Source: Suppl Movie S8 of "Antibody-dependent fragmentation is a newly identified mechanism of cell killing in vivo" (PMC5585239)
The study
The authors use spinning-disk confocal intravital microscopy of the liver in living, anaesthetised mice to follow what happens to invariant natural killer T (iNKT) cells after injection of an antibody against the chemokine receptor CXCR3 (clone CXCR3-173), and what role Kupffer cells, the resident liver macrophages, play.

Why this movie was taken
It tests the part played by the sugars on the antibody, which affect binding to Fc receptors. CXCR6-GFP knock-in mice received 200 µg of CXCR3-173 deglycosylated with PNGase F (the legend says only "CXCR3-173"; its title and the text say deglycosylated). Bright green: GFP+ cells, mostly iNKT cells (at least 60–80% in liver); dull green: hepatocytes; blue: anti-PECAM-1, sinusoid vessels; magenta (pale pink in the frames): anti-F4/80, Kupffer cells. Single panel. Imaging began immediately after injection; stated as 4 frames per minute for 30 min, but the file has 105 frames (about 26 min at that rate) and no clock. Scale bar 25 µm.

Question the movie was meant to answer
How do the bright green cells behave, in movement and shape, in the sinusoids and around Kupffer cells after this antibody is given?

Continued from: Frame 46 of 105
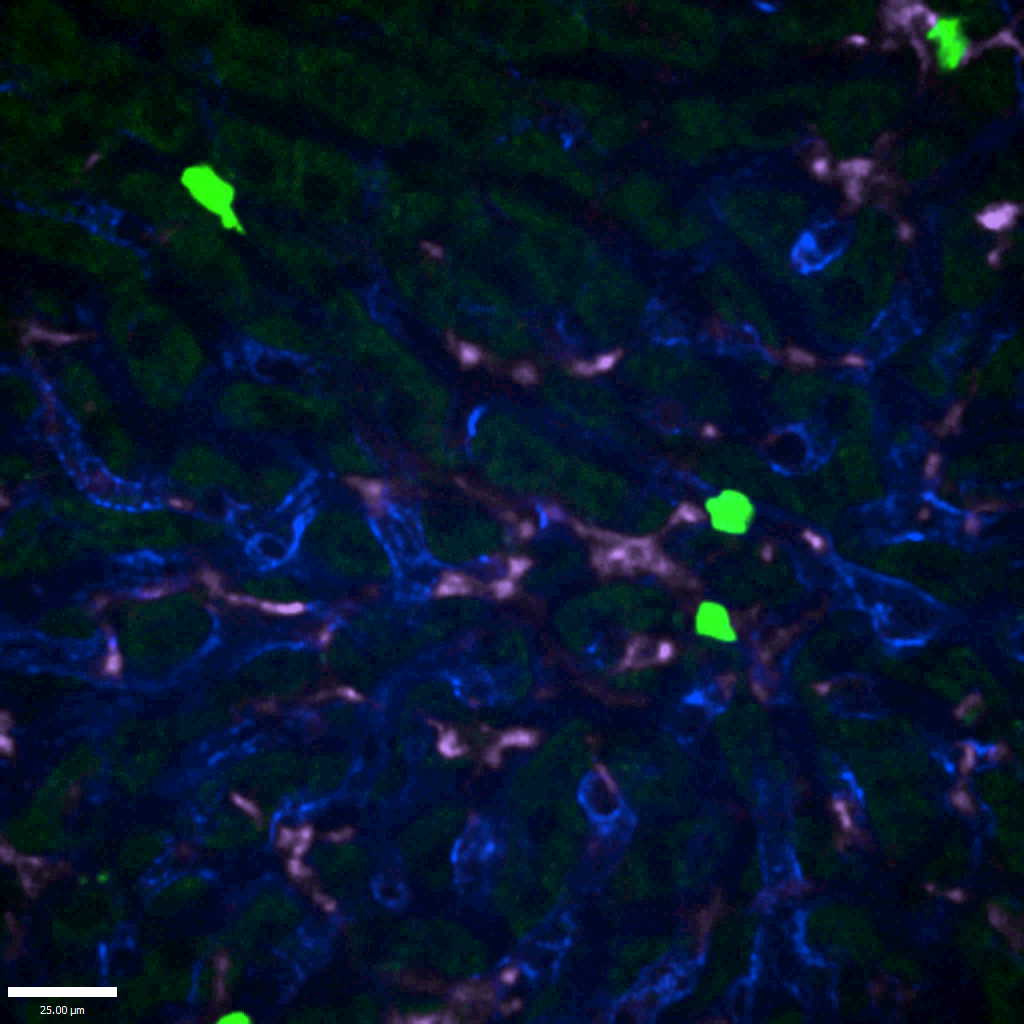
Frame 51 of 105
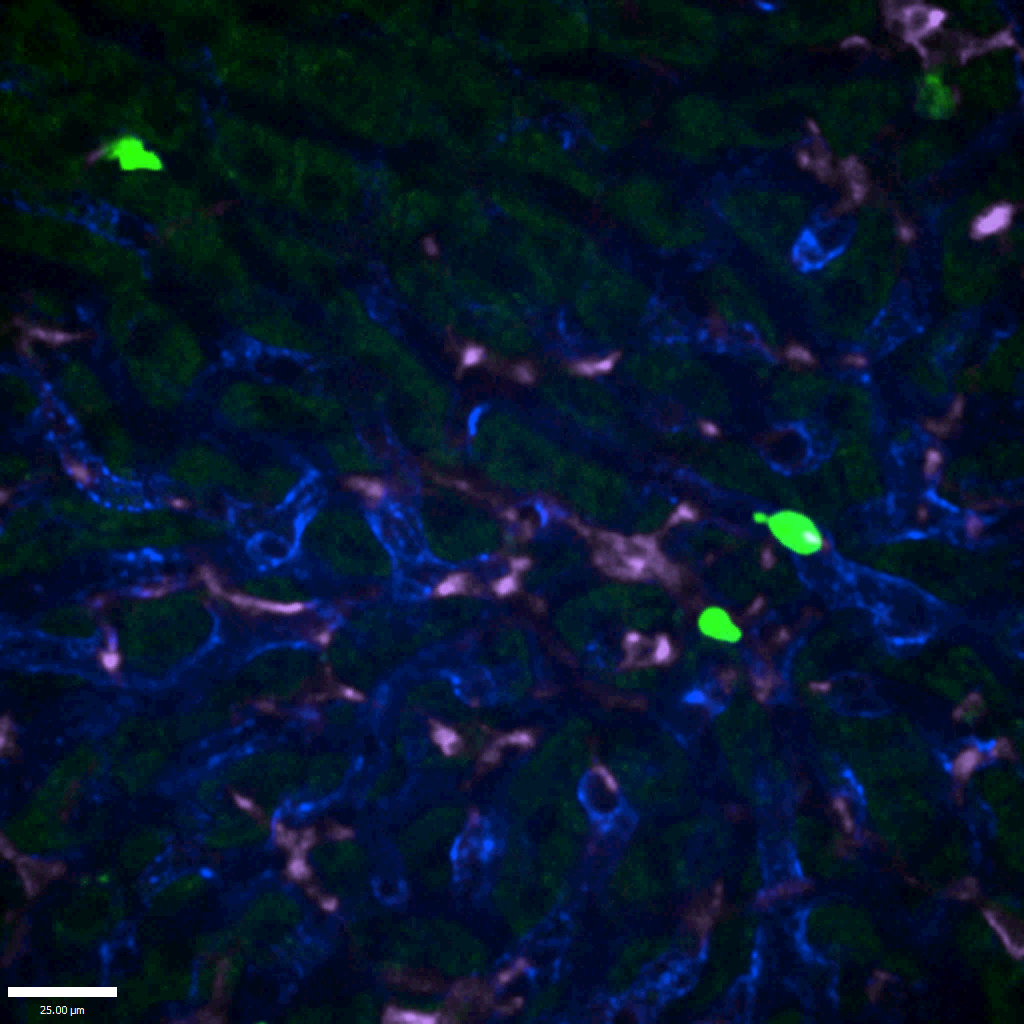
At about twelve and a half minutes, GFP+ cells still crawl along the sinusoids, and a cell that rounded after passing a Kupffer cell shows no lasting defect. That cell keeps a steady 3–4 µm per step, briefly turns wedge-shaped, then becomes a smooth oval with a knob behind, probably a re-formed uropod. It covers about 16 µm, and its front now overlaps an F4/80 spot that was already there, so this is a new contact rather than carried macrophage material.

The most persistent cell draws in its trailing thread within 15 s, as expected if a retraction fibre detached. It curves along at 4–5 µm per step, then advances under 2 µm and turns ragged on reaching a faint Kupffer arm. Similar earlier slowdowns ended in rerouting.

The newcomer moves about 13 µm away from its Kupffer cell body while fading, probably changing depth.

The central cell rounds, then points outward again, shifting about 1 µm: active but still retained.

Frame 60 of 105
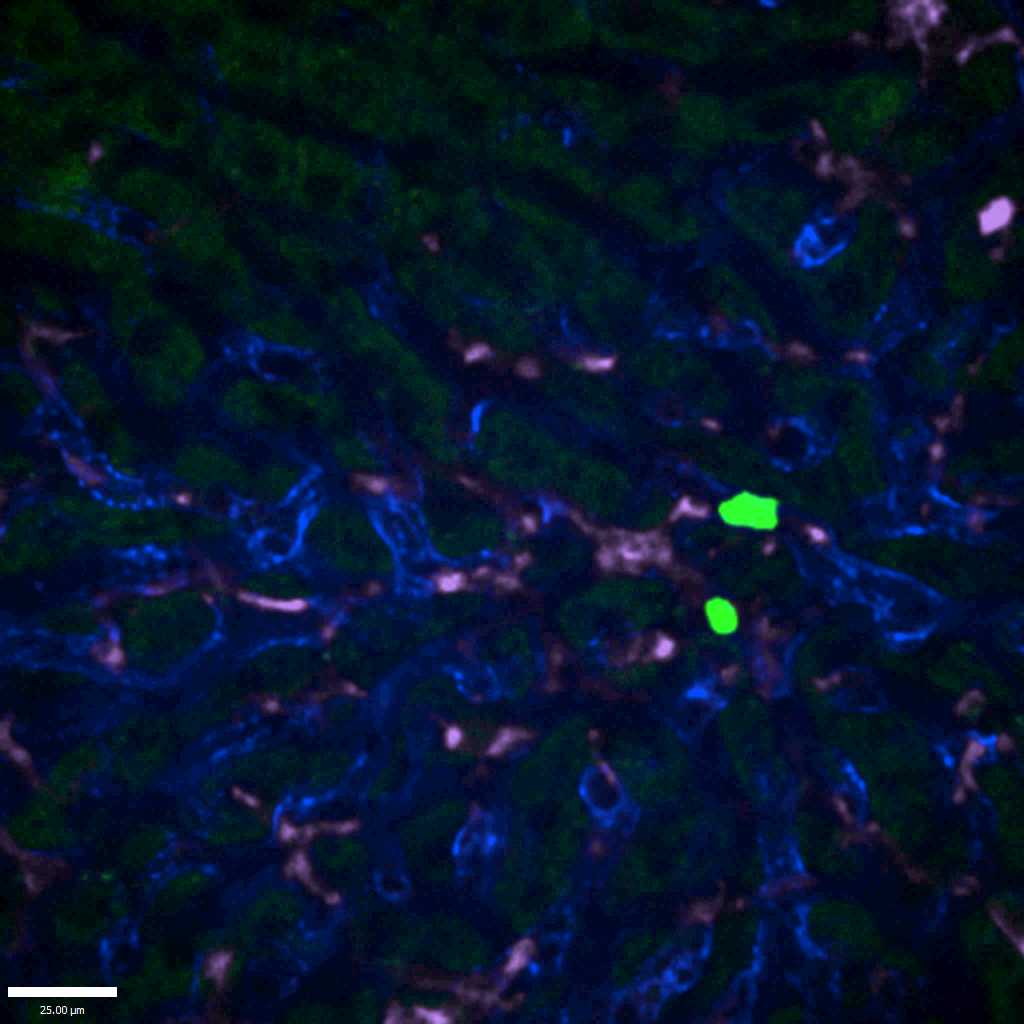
At nearly fifteen minutes, the GFP+ cell that had met the F4/80 spot reverses rather than being captured. Its rear knob thickens and lengthens over the first minute while the body barely advances. The old front then thins and is pulled in, leaving a compact, angular cell about 11 µm back along the sinusoid, almost at the Kupffer cell arm tip it had passed before. A new actin-driven front has probably formed at the former rear, so my reading of that knob as a settled uropod was at best temporary. The spot stays behind, with no visible tether.

The persistent cell dims first at the end nearest the Kupffer arm, keeps one bright knob briefly, then becomes a faint patch drifting past the arm. This looks like a front-first change of depth, though GFP loss cannot be excluded. The newcomer has nearly vanished too.

The central cell rounds, makes a brief small point, then becomes oval, shifting about 2 µm: still locally active, its retention unresolved.

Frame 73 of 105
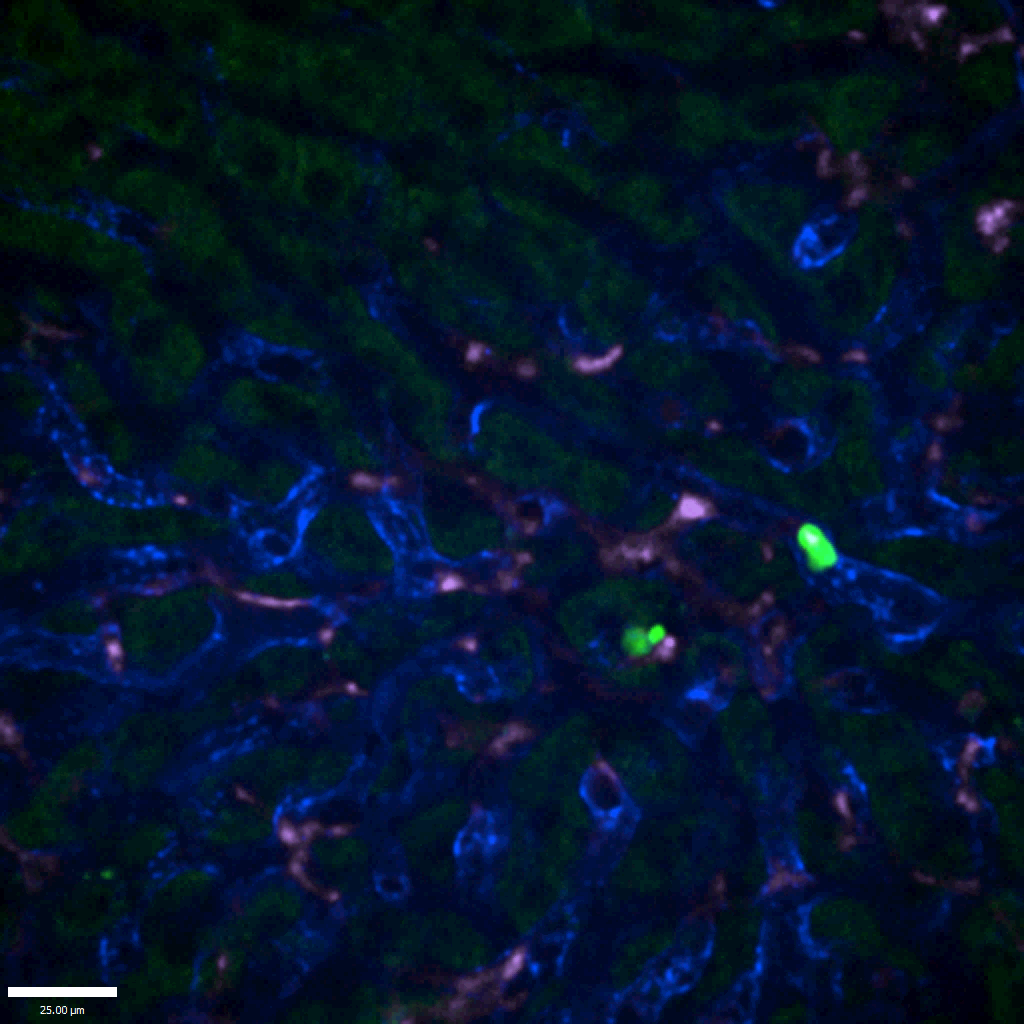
At about eighteen minutes the central GFP+ cell, my strongest candidate for retention, has finally moved away, so its hold was reversible and lasting capture there is now unlikely. Its rounded body first broadens on one side, becomes lobed, then stretches into a bar and crawls about 18 µm over roughly three minutes to another F4/80 spot. A new actin-driven front probably pulled it free. In the last 30 to 45 s the leading body turns dim and rounded while a small rear knob stays bright. That most simply means the front has changed depth, but GFP loss or injury at this new Kupffer contact must be considered; return at full brightness would decide.

The upper cell reverses again: it reshapes almost in place for a minute, draws in its rear knob, then moves about 18 µm back onto the F4/80 spot it had left. It slows there while elongating past it along the sinusoid, as in earlier passing contacts, so overlap alone does not show capture.

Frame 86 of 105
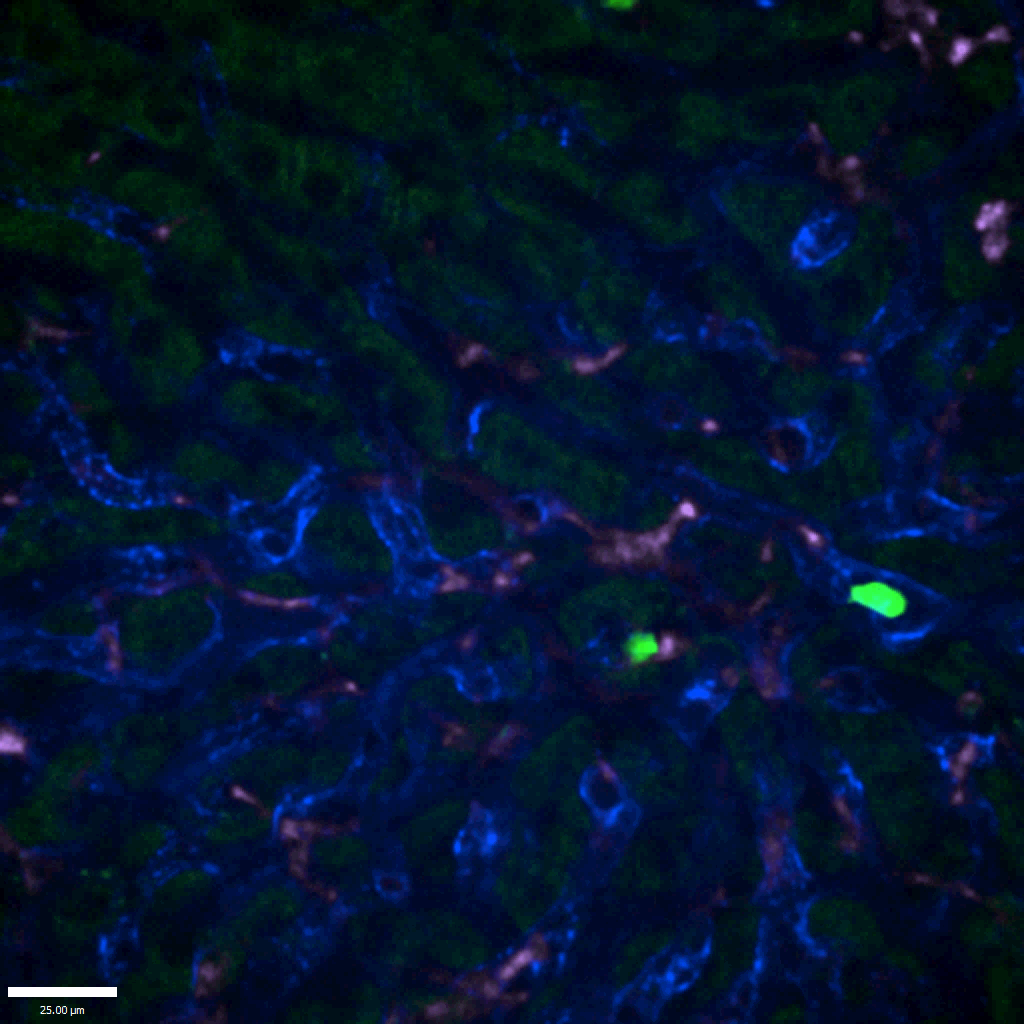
Around 21 minutes after injection, neither GFP+ cell shows lasting damage from its Kupffer cell contact, though the two behave differently. The upper cell leaves the F4/80 spot again. For about 90 s it gains only some 5 µm, stretching into a waisted form whose thin rear still overlaps the spot. It then bends, draws that rear in and speeds up to roughly 10–15 µm/min, reaching the wider sinusoid beyond as a compact bar. A new actin-driven front probably pulled while myosin retracted the rear, breaking a weak adhesion. The spot stays behind, and no GFP+ piece is left on it.

The central cell remains dim beside its F4/80 spot for about 90 s, then brightens again as an angular, compact body. Only about half of its earlier total GFP signal returns. The recovery makes a change of depth the likeliest reason for the dimming, with part of the cell still out of plane, but some GFP loss cannot yet be excluded. It has barely moved for three minutes, so it may be retained again, but its earlier hold proved reversible. Another GFP+ cell has just entered the field, far from both.

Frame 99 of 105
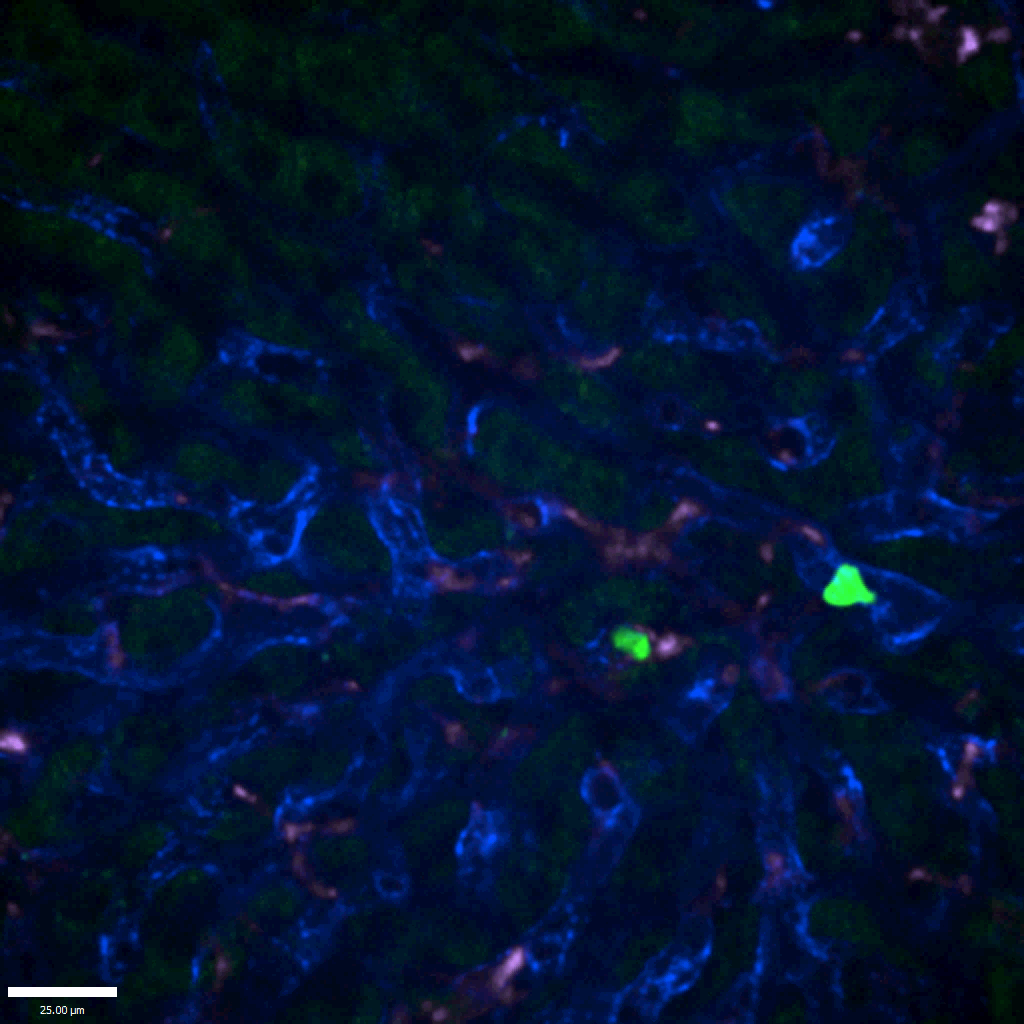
At nearly 24 minutes the central GFP+ cell proves to be intact. For a single frame the focus of the GFP image jumps, the hepatocytes dim and change pattern, and the cell appears as a full, smooth, bright sphere about 7 µm across beside its F4/80 spot. In the next frame the focus returns and it is again partial, then two-lobed. The dimming therefore came mainly from its depth, not from lysis or wholesale loss of GFP. Otherwise it moves only about 2 µm, so more than six minutes there makes renewed retention plausible.

The upper cell is still steering for itself. It first advances about 8 µm into the wider sinusoid over a minute, drawing out a thin rear tail. By about 23 minutes that former rear has thickened into a blunt end and the body is narrow and bent. The old front is then gathered in, and the cell crawls back about 16 µm in a little over two minutes, ending with a point toward the F4/80 spot it had left. Actin growth has probably shifted to the old rear while myosin retracted the former front. It turns away from any visible F4/80 signal, so a Kupffer cell need not have repelled it, but F4/80 has faded strongly by now and a thin arm could be missed. The cell that had just entered leaves again within a minute.

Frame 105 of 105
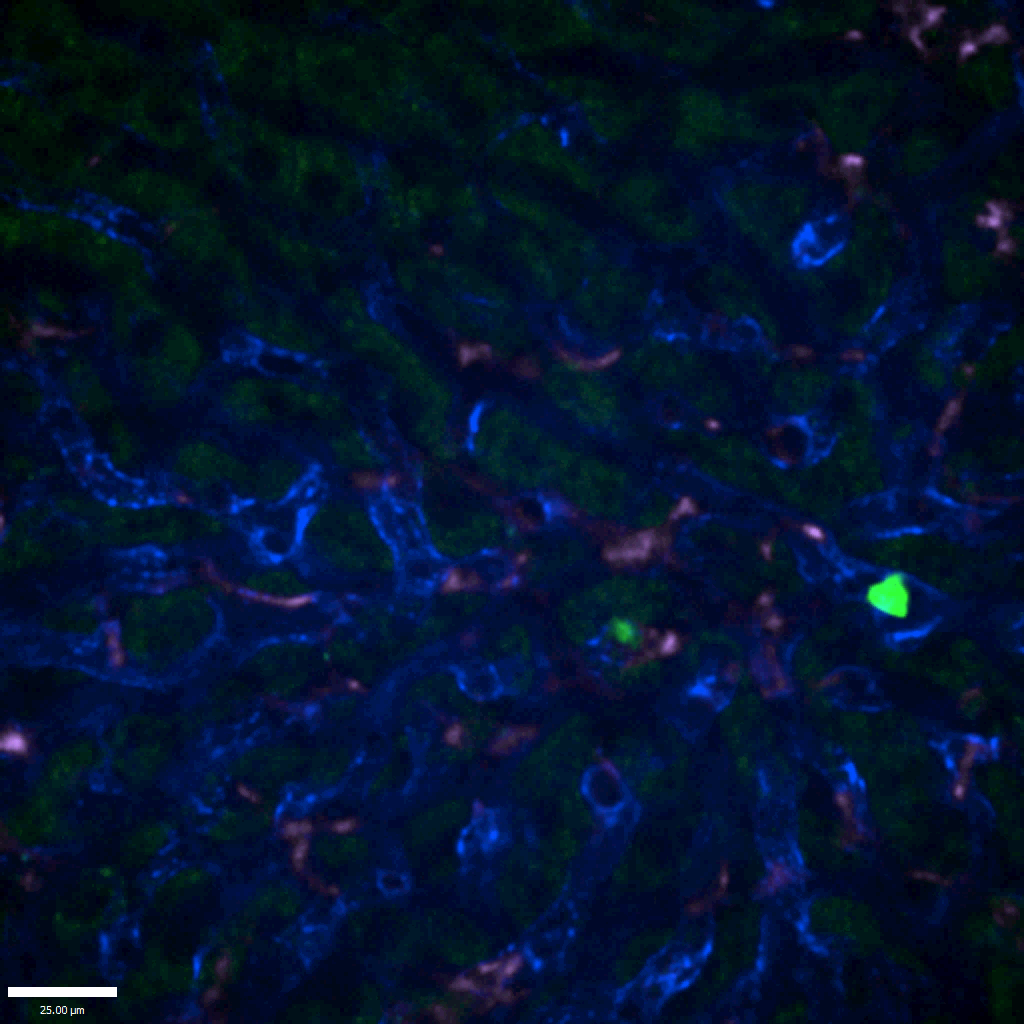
At about 26 minutes, the upper GFP+ cell repolarises once more, so it still patrols at the end of the recording. It spends some 30 s nearly in place, sprouting several lobes at once. The lobe facing the wider sinusoid then wins, and the body narrows into a bar and follows it about 10 µm from its starting point, at roughly 10 µm/min, ending compact. Actomyosin probably retracted the lobes facing the F4/80 spot.

The central cell fades first on the side away from its F4/80 spot, while a shrinking bright knob stays near the macrophage. The knob then disappears, leaving a dim patch about 4 µm from its earlier centre. The hepatocyte pattern hardly changes over these last steps, so the cell itself has probably moved in depth, front first, rather than the focus. It was shown whole only about two minutes earlier, but GFP loss after that cannot be excluded before the movie ends.

Overall, no cell is seen to be lysed or to leave a piece on a Kupffer cell. In the companion movies with intact antibody, a crawling cell draws out a neck that snaps, and its GFP+ fragment stays on the Kupffer cell for more than ten minutes. The contrast fits weakened Fc binding, although it rests on a few cells.

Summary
Liver iNKT cells patrol sinusoids by crawling along endothelium, repeatedly meeting Kupffer cells, whose Fc receptors can grip antibody-coated cells. Removing the Fc sugars should weaken that grip. Here about six CXCR6-GFP+ cells were present at the start, and most kept crawling, averaging roughly 7–15 µm/min with bursts near 20, by extending lobes, probably actin-driven, and drawing in a trailing knob. Other work gives an average near 10 µm/min [PMC4438604]. Rounding from about 3 min was reversible. Between 4 and 13 min, several cells touched Kupffer arms, slowed or turned, then moved on; a jump near 10 min reflects a change of focus and probably half a minute to a minute of missing frames. The upper cell reversed repeatedly from about 13 min and was still repolarising at 26 min. The central cell stayed by one Kupffer cell arm for about 15 min, flexing and pointing, then crawled about 18 µm to another F4/80 spot by 18 min. There it dimmed and partly recovered. A brief focal jump near 24 min showed it whole and round, before it dimmed again by the end. Other cells left the field or faded, probably by changing depth.

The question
After deglycosylated CXCR3-173, the bright cells mostly kept migrating and changing shape, Kupffer contacts were usually brief, and no cell was seen to shed a fragment. Frames 17–37 show cells crossing or leaving Kupffer arms, frames 42–51 show passage after contact, and frames 66–86 show a cell stretching off an F4/80 spot and leaving nothing on it. The companion movies supply the comparison. With intact antibody, crawling cells draw out necks that snap and leave GFP+ pieces on Kupffer cells for many minutes. With isotype antibody a cell crawls over Kupffer cells without visibly losing pieces, at speeds similar to those here. The central cell (frames 1–60) is an exception to the brief contacts: long retention, but reversible, as frame 73 shows, and intact at frame 96. The movie answers the descriptive question clearly for the few cells followed. The contrast supports a role for Fc-sugar-dependent binding, but it lacks proof that these cells bound the deglycosylated antibody. F4/80 is renewed only every second frame, PECAM-1 only about every eighth, and F4/80 fades several-fold, so late contacts may be missed.

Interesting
First, the upper cell shuttled along one stretch of sinusoid (frames 51–105), once turning without visible F4/80 contact. Crawling is known to be random and independent of flow [PMC4438604], so this may be ordinary search, or a local cue. The reversals are certain, the cause is not. CXCR6 and LFA-1/ICAM-1 appear dispensable for sinusoidal crawling [PMC7527534, PMC4438604], so tracking many cells with labelled flow and with other adhesion or chemokine pathways blocked would help.

Second, the central cell stayed about 15 min yet remained active, then settled by another F4/80 spot. It may adhere through residual Fc binding, CD1d or integrins, or be a different GFP+ cell type. Anti-CD1d blocks firm adhesion of iNKT cells to Kupffer cells during infection [PMC4438604], and arrested iNKT cells that still extend pseudopods are known after stroke [PMC7527534]. Confidence in the dwelling is high, in any mechanism low. Fc-receptor-deficient mice, CD1d blockade and CD1d-tetramer labelling would separate these.

Third, cells often dimmed front first near Kupffer arms (frames 51–60, 60–73, 99–105). The focal jump at frame 96, when the central cell appeared whole for one frame, shows that depth explains much of this. They may be dipping around vessel bends or, more speculatively, entering the space of Disse; exit from the vessel is unproven. Fast z-stacks with a viability dye would tell.

